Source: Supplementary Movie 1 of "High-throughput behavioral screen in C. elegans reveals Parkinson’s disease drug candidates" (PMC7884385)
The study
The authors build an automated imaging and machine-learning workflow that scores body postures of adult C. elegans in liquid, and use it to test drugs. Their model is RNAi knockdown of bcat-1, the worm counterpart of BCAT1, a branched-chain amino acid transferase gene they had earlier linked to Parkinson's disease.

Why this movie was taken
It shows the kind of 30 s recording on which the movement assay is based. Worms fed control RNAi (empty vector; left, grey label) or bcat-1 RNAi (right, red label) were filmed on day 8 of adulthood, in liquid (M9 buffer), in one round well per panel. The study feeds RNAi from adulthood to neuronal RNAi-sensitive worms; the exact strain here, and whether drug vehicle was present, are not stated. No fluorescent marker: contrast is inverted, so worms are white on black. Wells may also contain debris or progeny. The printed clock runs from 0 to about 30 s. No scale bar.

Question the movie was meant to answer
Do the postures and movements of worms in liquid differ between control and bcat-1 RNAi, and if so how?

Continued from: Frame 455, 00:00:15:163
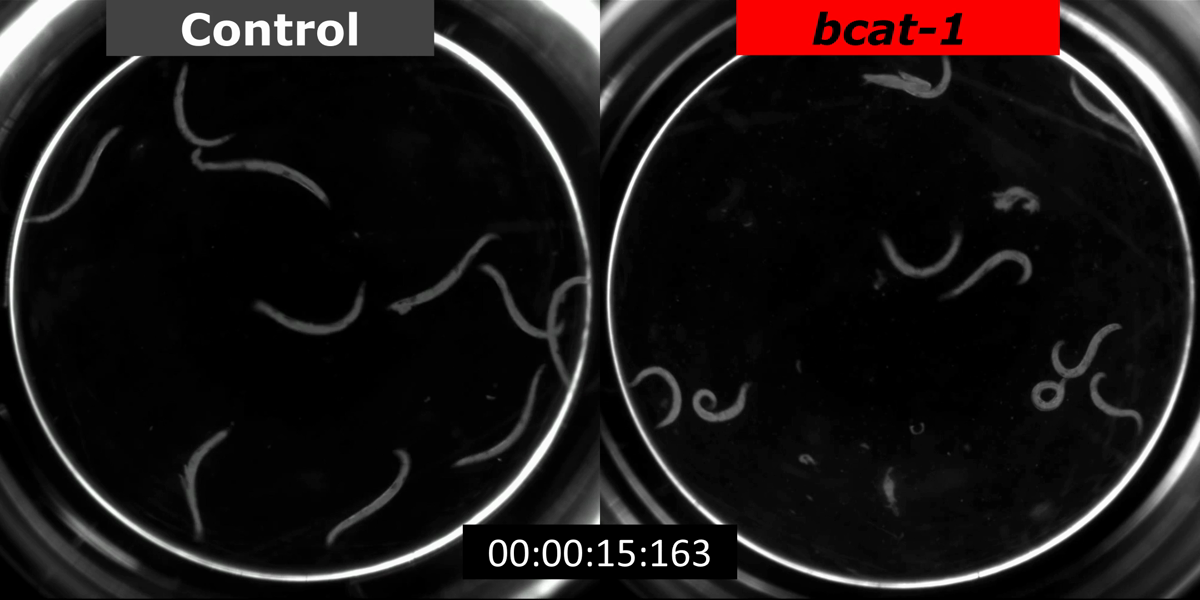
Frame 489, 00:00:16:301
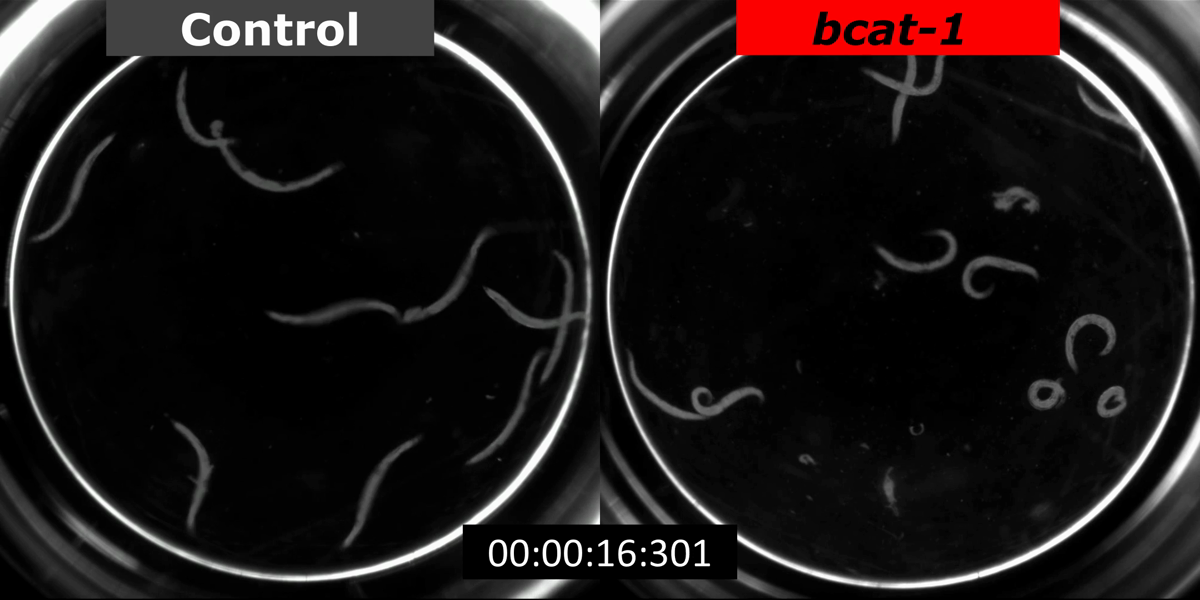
Opposite-side drive, which I inferred for the uncoiling bcat-1 RNAi worms, carries through to a full opposite bend in two of them, and in one it overshoots. The wall-side cluster worm passes from an S into a ring within about 0.6 s and stays shut, but this ring is wound toward the side opposite to its last spiral. Its middle neighbour likewise goes from a deep bend on one side, through an S, to a deep C on the other. Their hand-over therefore works; what probably fails is stopping the new bend at a swimming amplitude.

Other worms do not hand over. The central worm straightens by 15.5 s but bends back to the same side by 15.8 s. The worm right of mid-well also keeps its side, but now curls with its other end, so its problem is not confined to one region. The left-hand worm keeps its curl while its free half swings to the opposite side by about 16 s. The smaller ring stays shut.

The left mid-well control passes from U through straight to an arch by 15.9 s. Yet the lower-left control also nearly straightens and re-bends the same way before reversing by 16.1-16.3 s, so a single missed hand-over is not specific to knockdown.

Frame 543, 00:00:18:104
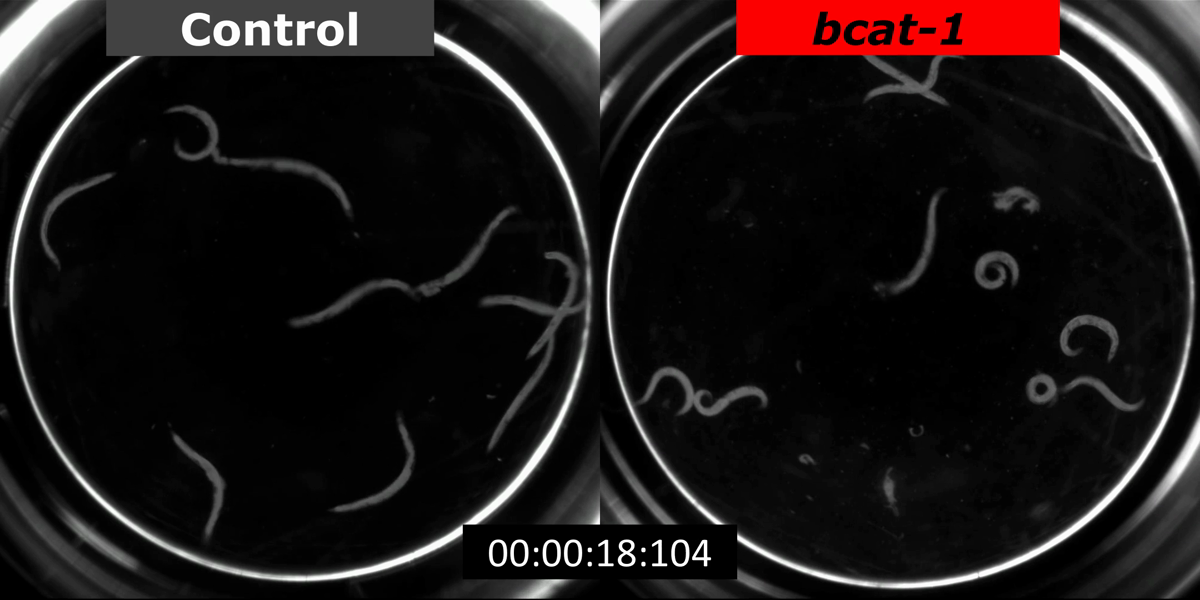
The bcat-1 RNAi worms fail and recover independently over this interval. The wall-side cluster worm stays a ring until about 17.5 s, then opens into a wave by 18.1 s, while the worm right of mid-well winds from hook to spiral by 16.9 s and remains wound for about 1.2 s. This staggered timing makes the near-simultaneous uncoiling around 15 s more likely to have been chance.

The central worm curls, nearly straightens at 16.9 s and curls back to the same side by 17.8 s; as it opens at about 18.1 s, only its free end bends slightly the other way, so hand-over there is at best partial. The left-hand curl hardly changes whether its neighbour touches it or not, while its free half holds the bend it switched to near 16 s. That half has changed side only twice so far, which looks like very slow switching beside a region that never releases.

The small ring stays shut, but a free tip slides out from it and is tucked in again by 18 s without visible contact at that tip, so this worm is probably alive.

The left mid-well control switches between arch and U roughly every 0.3 s after 17.2 s. The bottom control holds an arch for about 0.5 s, then reverses within about 0.3 s.

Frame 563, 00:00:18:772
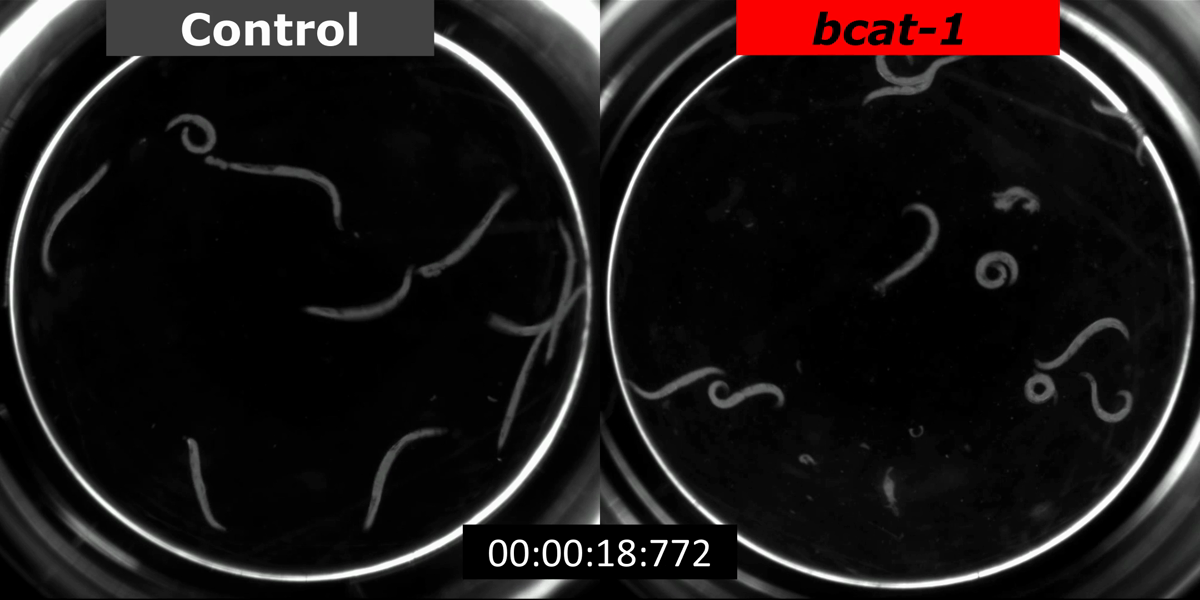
The bcat-1 RNAi circuit shows failed and successful switching side by side. The central worm briefly straightens at about 18.4 s, but the slight opposite bend of its free end is then lost: that end hooks by 18.6-18.8 s toward the same side as the worm's last two curls. A weak reversal is thus overridden, probably by renewed drive on the favoured side. In the right-hand cluster, the wave-like worm nearest the wall does hand over, its bend changing side between about 18.0 and 18.3 s, but it then deepens into a hook on the new side. The C-shaped worm beside it opens to an S, out of step with it. The worm right of mid-well stays spiralled, a bout now of nearly 2 s, and the small ring and left-hand curl persist, although the curled worm's neighbour opens freely.

The control nearest the left wall completes a full cycle, from C to opposite bend and back, in about 0.7 s, and the left mid-well control goes from arch to U in about 0.3 s. The upper-left control, however, tightens from an open hook to nearly a closed ring. Whether it reopens promptly will show if its bend termination is intact.

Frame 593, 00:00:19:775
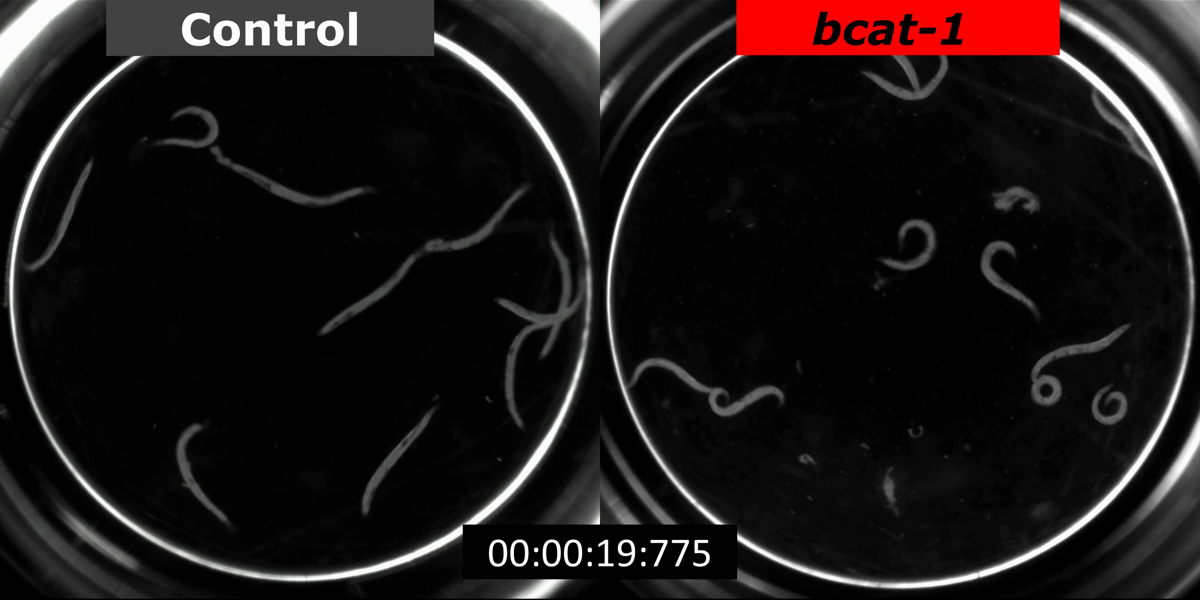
Bend release succeeds in both groups but comes later in the bcat-1 RNAi worms. The upper-left control answers the question I left open: it stays nearly ringed for about 0.7 s, loosens by 19.6 s and is an open hook by 19.8 s, though it has not yet reversed. The bcat-1 worm right of mid-well leaves its spiral only after about 2.5 s, passing through a ring by 19.4 s to a hook. One end straightens while the other stays curled, suggesting that release, like hand-over, occurs region by region.

As that worm opens, the central worm deepens its hook toward a loop over the full second, and a right-hand cluster worm winds from hook to near-ring. This slow tightening fits sustained drive to one side better than passive failure to relax. The small ring and left-hand curl persist.

A mid-well control goes from U to arch and back in about 0.7 s while its end meets a neighbour that also keeps bending, so contact need not stall swimming.

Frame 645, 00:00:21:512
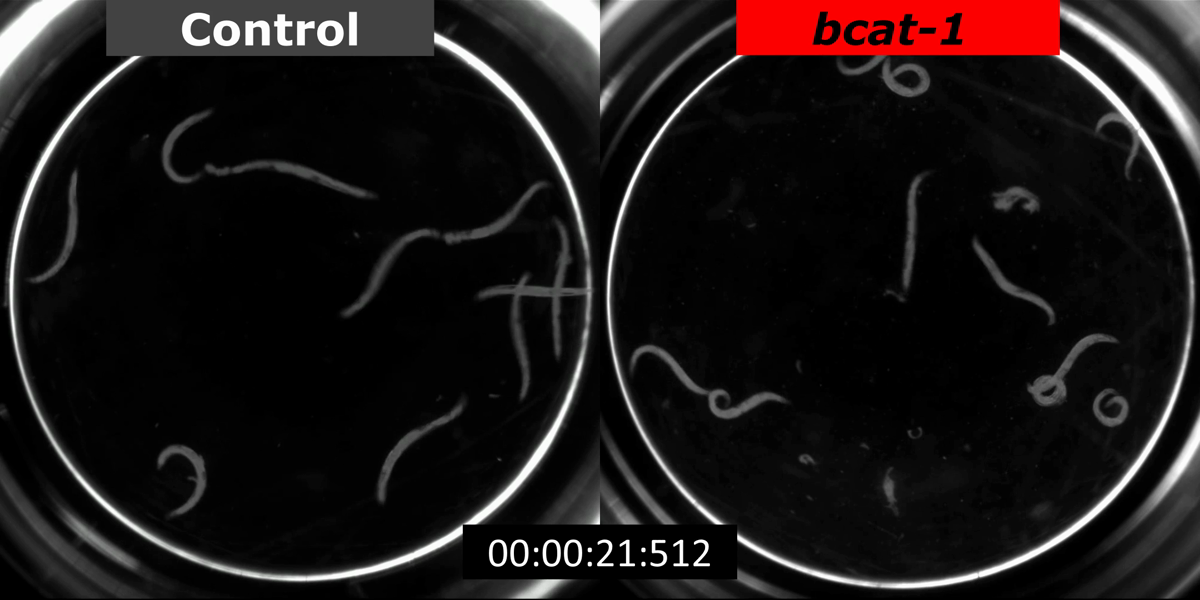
The bcat-1 RNAi circuit again changes state within one animal. The central worm, whose hook had been deepening, opens to near-straight by 20.3 s, then makes shallow alternating bends at about 0.9 s per cycle, so sustained one-sided drive can give way quickly to rhythm. The worm right of mid-well passes through an S but bends back toward its original side by 21.0 s, now at its other end, probably as a slow travelling bend.

Others stay caught: the wall-side cluster worm remains wound for the full 1.7 s, a well-top worm loops from about 20.3 s onward, and the small ring is still shut. The left-hand curl persists too, whether or not its neighbour lies against it.

The upper-left control re-closes almost to a ring at 20.3 s, but reaches an S by 21.0 s and an opposite C by 21.5 s, so its hand-over works, though late. The lower-left control also reverses a deep C within about 1.2 s.

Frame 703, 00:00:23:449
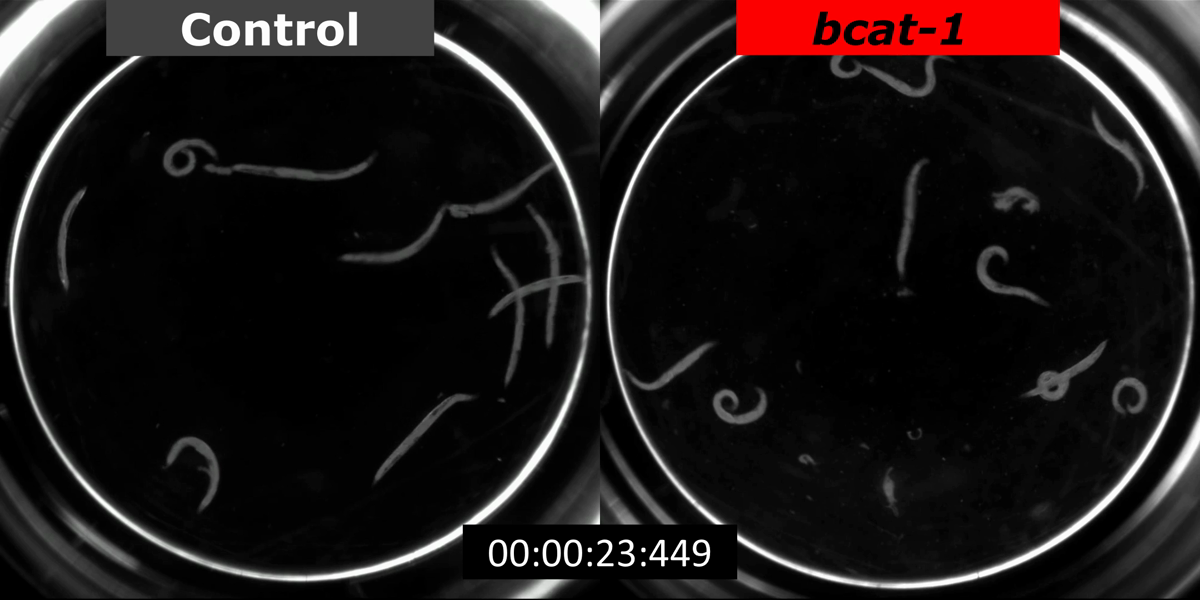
The bcat-1 RNAi worms open and re-coil within seconds, so the release step works but does not reliably restore rhythm. The wall-side cluster worm leaves its long coil between 22.4 and 22.8 s, passes from a U to an arch, then is a ring again by 23.4 s, now wound toward the opposite side. Like its earlier switch near 15.5 s, this is a completed hand-over that runs on into a new coil. A well-top worm also opens by 22.8 s after about 2.5 s looped. The worm right of mid-well reverses its curvature until about 22.8 s, then winds one end into a hook back toward its original side. The central worm bends to one side for most of the interval, the side opposite to its hooks near 16-20 s, so its bias has changed side unless it rolled.

The left-hand curled worm stays wound with its neighbour clear, and its free end switches to join the spiral by about 22.3 s, so contact is not needed to hold it. The small ring persists.

Controls overlap in coil duration: the upper-left one closes to a ring and stays shut for about 1 s, and the lower-left opens from a near-ring but re-bends the same way. The left mid-well control still cycles in about 0.7 s.

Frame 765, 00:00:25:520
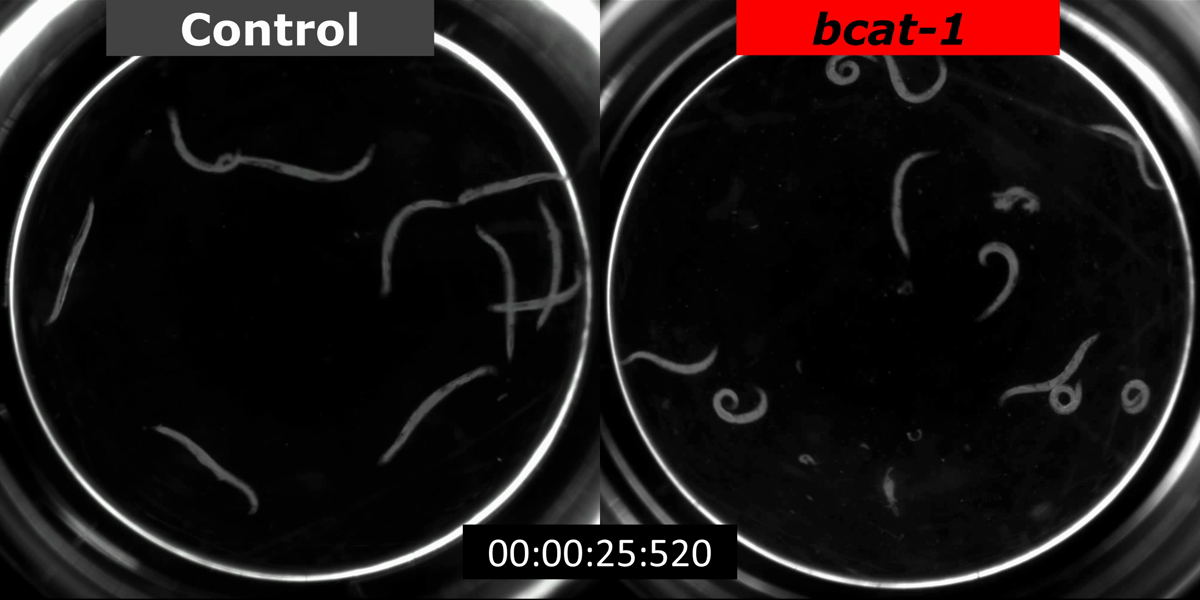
The bcat-1 RNAi circuit completes reversals in two worms that had recently seemed biased, while others stay wound. The worm right of mid-well holds its hook until about 24.5 s, is nearly straight by 24.9 s, bends the opposite way by 25.2 s, then hooks toward that new side. The central worm switches sides, flipping curvature between 25.2 and 25.5 s, so the one-sided bias I suggested for it last time was at most brief.

The wall-side cluster worm stays a ring for the full 2 s, and the small ring and left-hand curl persist, as does a coil at the well top. Their freely bending neighbours make a shared cue in the liquid an unlikely cause; switching probably fails animal by animal.

Controls again overlap: the upper-left one leaves its ring only after 24.2 s, and the lower-left repeatedly re-hooks the same way after partly straightening. The mid-well control near the right-hand group still goes from U to arch and back in about 0.7 s.

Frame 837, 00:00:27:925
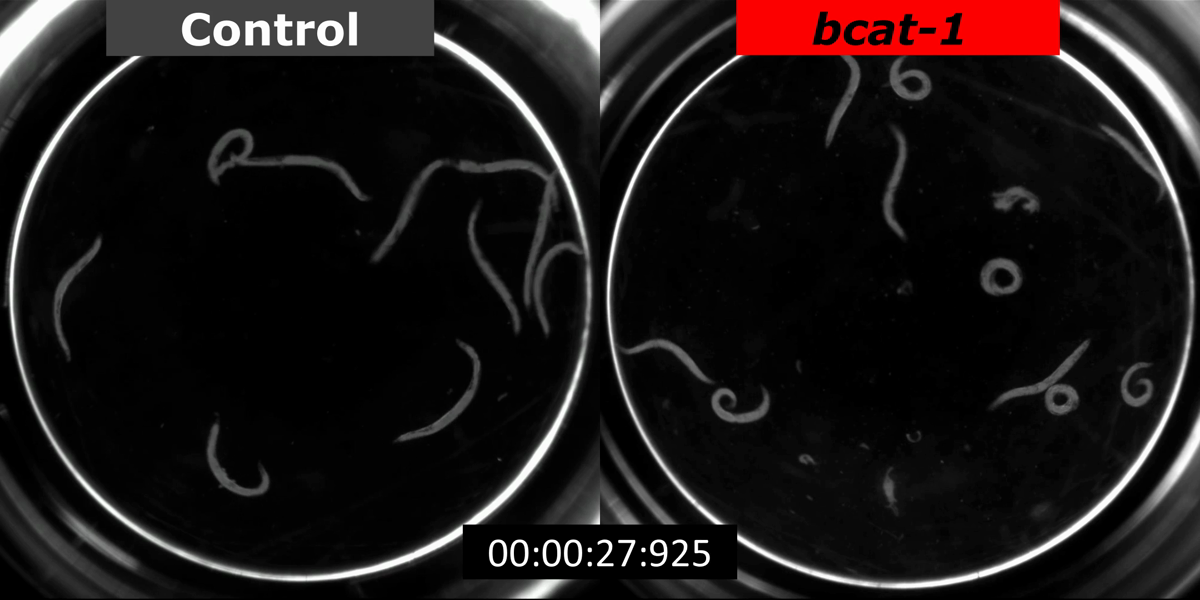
The bcat-1 RNAi worms can release a coil and hand over, yet the next bend again runs on. The wall-side cluster worm opens from ring to hook between 25.9 and 26.3 s and forms an S by 26.7 s; the opposite bend then spreads along its body, and by 27.9 s it is a spiral on the new side. Opposite-side drive is therefore sustained, probably too strongly or for too long. The worm right of mid-well does the same: it closes from hook to ring by 26.3 s, on the side it reached after its last reversal, and remains closed. Even the central worm, which had been alternating, holds a deep C to one side for about 1.3 s from 26.5 s.

The long-lasting well-top coil does better, opening through a loop and a hook into a wave within about 1.2 s, while its neighbour loops and stays looped for nearly 2 s. The small ring and left-hand curl persist.

Controls mostly reverse: the mid-well one near the right-hand group keeps alternating, and the lower-left goes from hook to opposite J within 0.8 s, ending its same-side run. Yet the upper-left control also reverses, then winds into a loop on its new side, so this sequence is not specific to knockdown.

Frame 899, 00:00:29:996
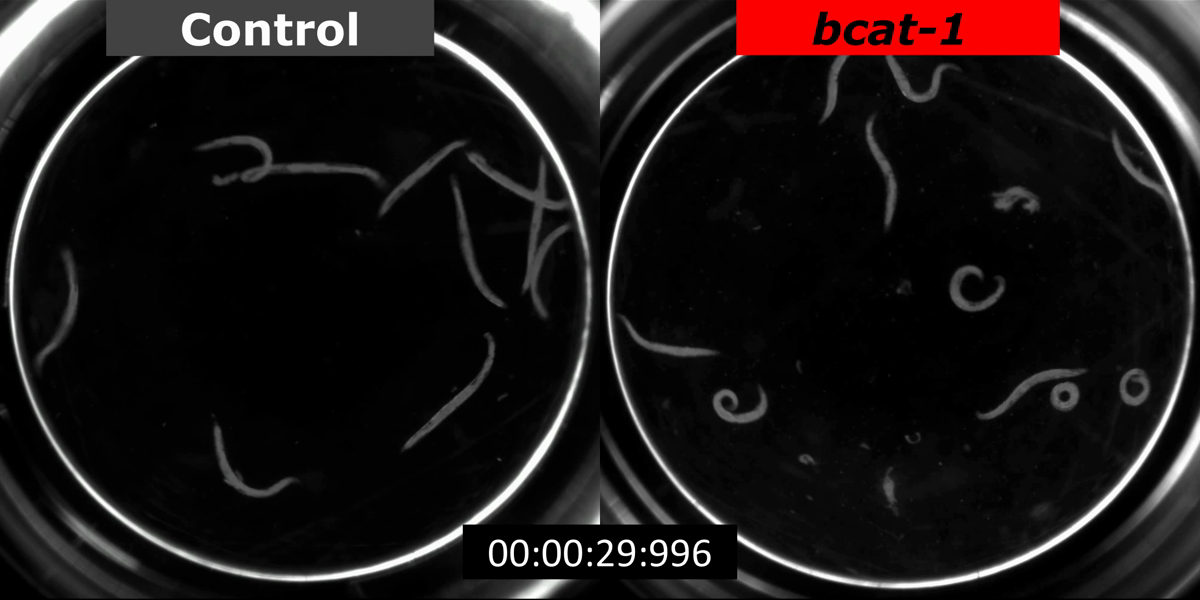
The bcat-1 RNAi worms end the recording as they spent it, releasing coils late and winding into new ones. The worm right of mid-well opens from 28.3 s after about 2 s as a ring and passes through an S at about 29.2 s; the opposite bend then takes over the whole body, and by 30.0 s it is almost a ring again, wound toward the other side. So this is a completed hand-over that overshoots. The looped well-top worm reaches an open U after about 3 s. The wall-side cluster worm stays coiled, while the central worm keeps making shallow bends.

The controls also switch sides, but mostly without coiling: the lower-left one reverses its hook and returns in about 2 s, and the lower-right one leaves a deep hook for an opposite bend within 0.3 s. The upper-left control stays looped for about a second before opening.

Overall, prolonged, tight coiling is commoner with knockdown, though not exclusive to it. Late and excessive bending fits best, but its neuronal cause is untested. The small ring is never seen open, yet its tip slides out by 28.5 s and tucks in again by 29.7 s, so sustained contraction is likelier than death, although a neighbour brushes it.

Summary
Swimming worms alternate bends: cholinergic motor neurons contract muscle on one side while GABAergic neurons relax the other. Most controls kept switching sides throughout, the left mid-well one in about 0.7-0.9 s per cycle. Deep control bends usually ended soon in opposite bends: one right-hand worm ringed at 7.9 s and was open by 8.4 s, then spiralled at 10.4 s and was open by 11.1 s. The upper-left worm stayed coiled for nearly 2 s around 22.4-24.3 s.

The bcat-1 RNAi worms varied. One at the well edge and the left-hand worm's neighbour alternated steadily, at about 1 and 1.6 s per cycle. The central one was spiralled at 0 s, alternated from about 6.8 to 14 s, bent mainly to one side until 20 s, then alternated with longer bends to the other. The worm right of mid-well stayed curled for about 4.5 s before 15.2 s, then repeatedly re-coiled. From about 15 s the wall-side cluster worm uncoiled four times and each time re-coiled toward the opposite side, each completed coil lasting about 2.5-4 s. A small ring never opened, though its tip moved, and a left-hand worm kept one end curled while its other half slowly changed side. Contraction and hand-over therefore survive; ending a bend on time is what probably fails.

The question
Yes, postures and movements differ in these two wells: bcat-1 RNAi worms coil more tightly, more often and usually for longer, with slowed or interrupted alternation, whereas controls mostly hold open C and S bends. Among worm outlines clear of neighbours and the rim, about 6% in the control well but 35-40% in the bcat-1 well spanned less than half a body length. The frames at 0, 9.3, 19.8 and 30.0 s show several coiled bcat-1 worms beside mostly open controls; 12.6-15.2 s and 28.3-30.0 s show slow release and re-coiling.

The movie answers partly. Controls also coil, and curling rises with age in wild-type swimmers [PMC4102393]; there is one well per group with few worms, and my outline count omits touching worms. It cannot show population effect size, neuronal cause, or whether dopamine is involved.

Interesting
1. The central bcat-1 worm switches between coiling and near-control rhythm, and its favoured side changes. This could mean an unstable circuit rather than fixed damage. Confidence: high for the switching, low for the cause. Test: calcium imaging of motor neurons and muscle across transitions, with optogenetic activation of GABAergic neurons during coils.

2. The wall-side worm's successive coils alternate sides, and the worm right of mid-well ends by re-coiling on the opposite side. This looks like swimming slowed and over-bent rather than a fixed dorsal or ventral bias. In one model, curvature feedback reaching a threshold switches the active side [PMC8560089], and losing GABA transmission lowers undulation frequency [PMC7986531]; a raised threshold or weak inhibition could fit. Confidence: moderate for alternating coils, since rolling could alter apparent side; low for mechanism. Test: faster filming with head and vulval markers to follow side and segment.

3. The small ring stays shut for 30 s, and the left-hand worm keeps one end curled while the other switches. These could be whole-body and regional forms of sustained contraction; the ring's moving tip argues against death, though neighbours touch it at times. Confidence: low. Test: longer filming, touch stimulation, viability staining, and a muscle relaxant such as muscimol.

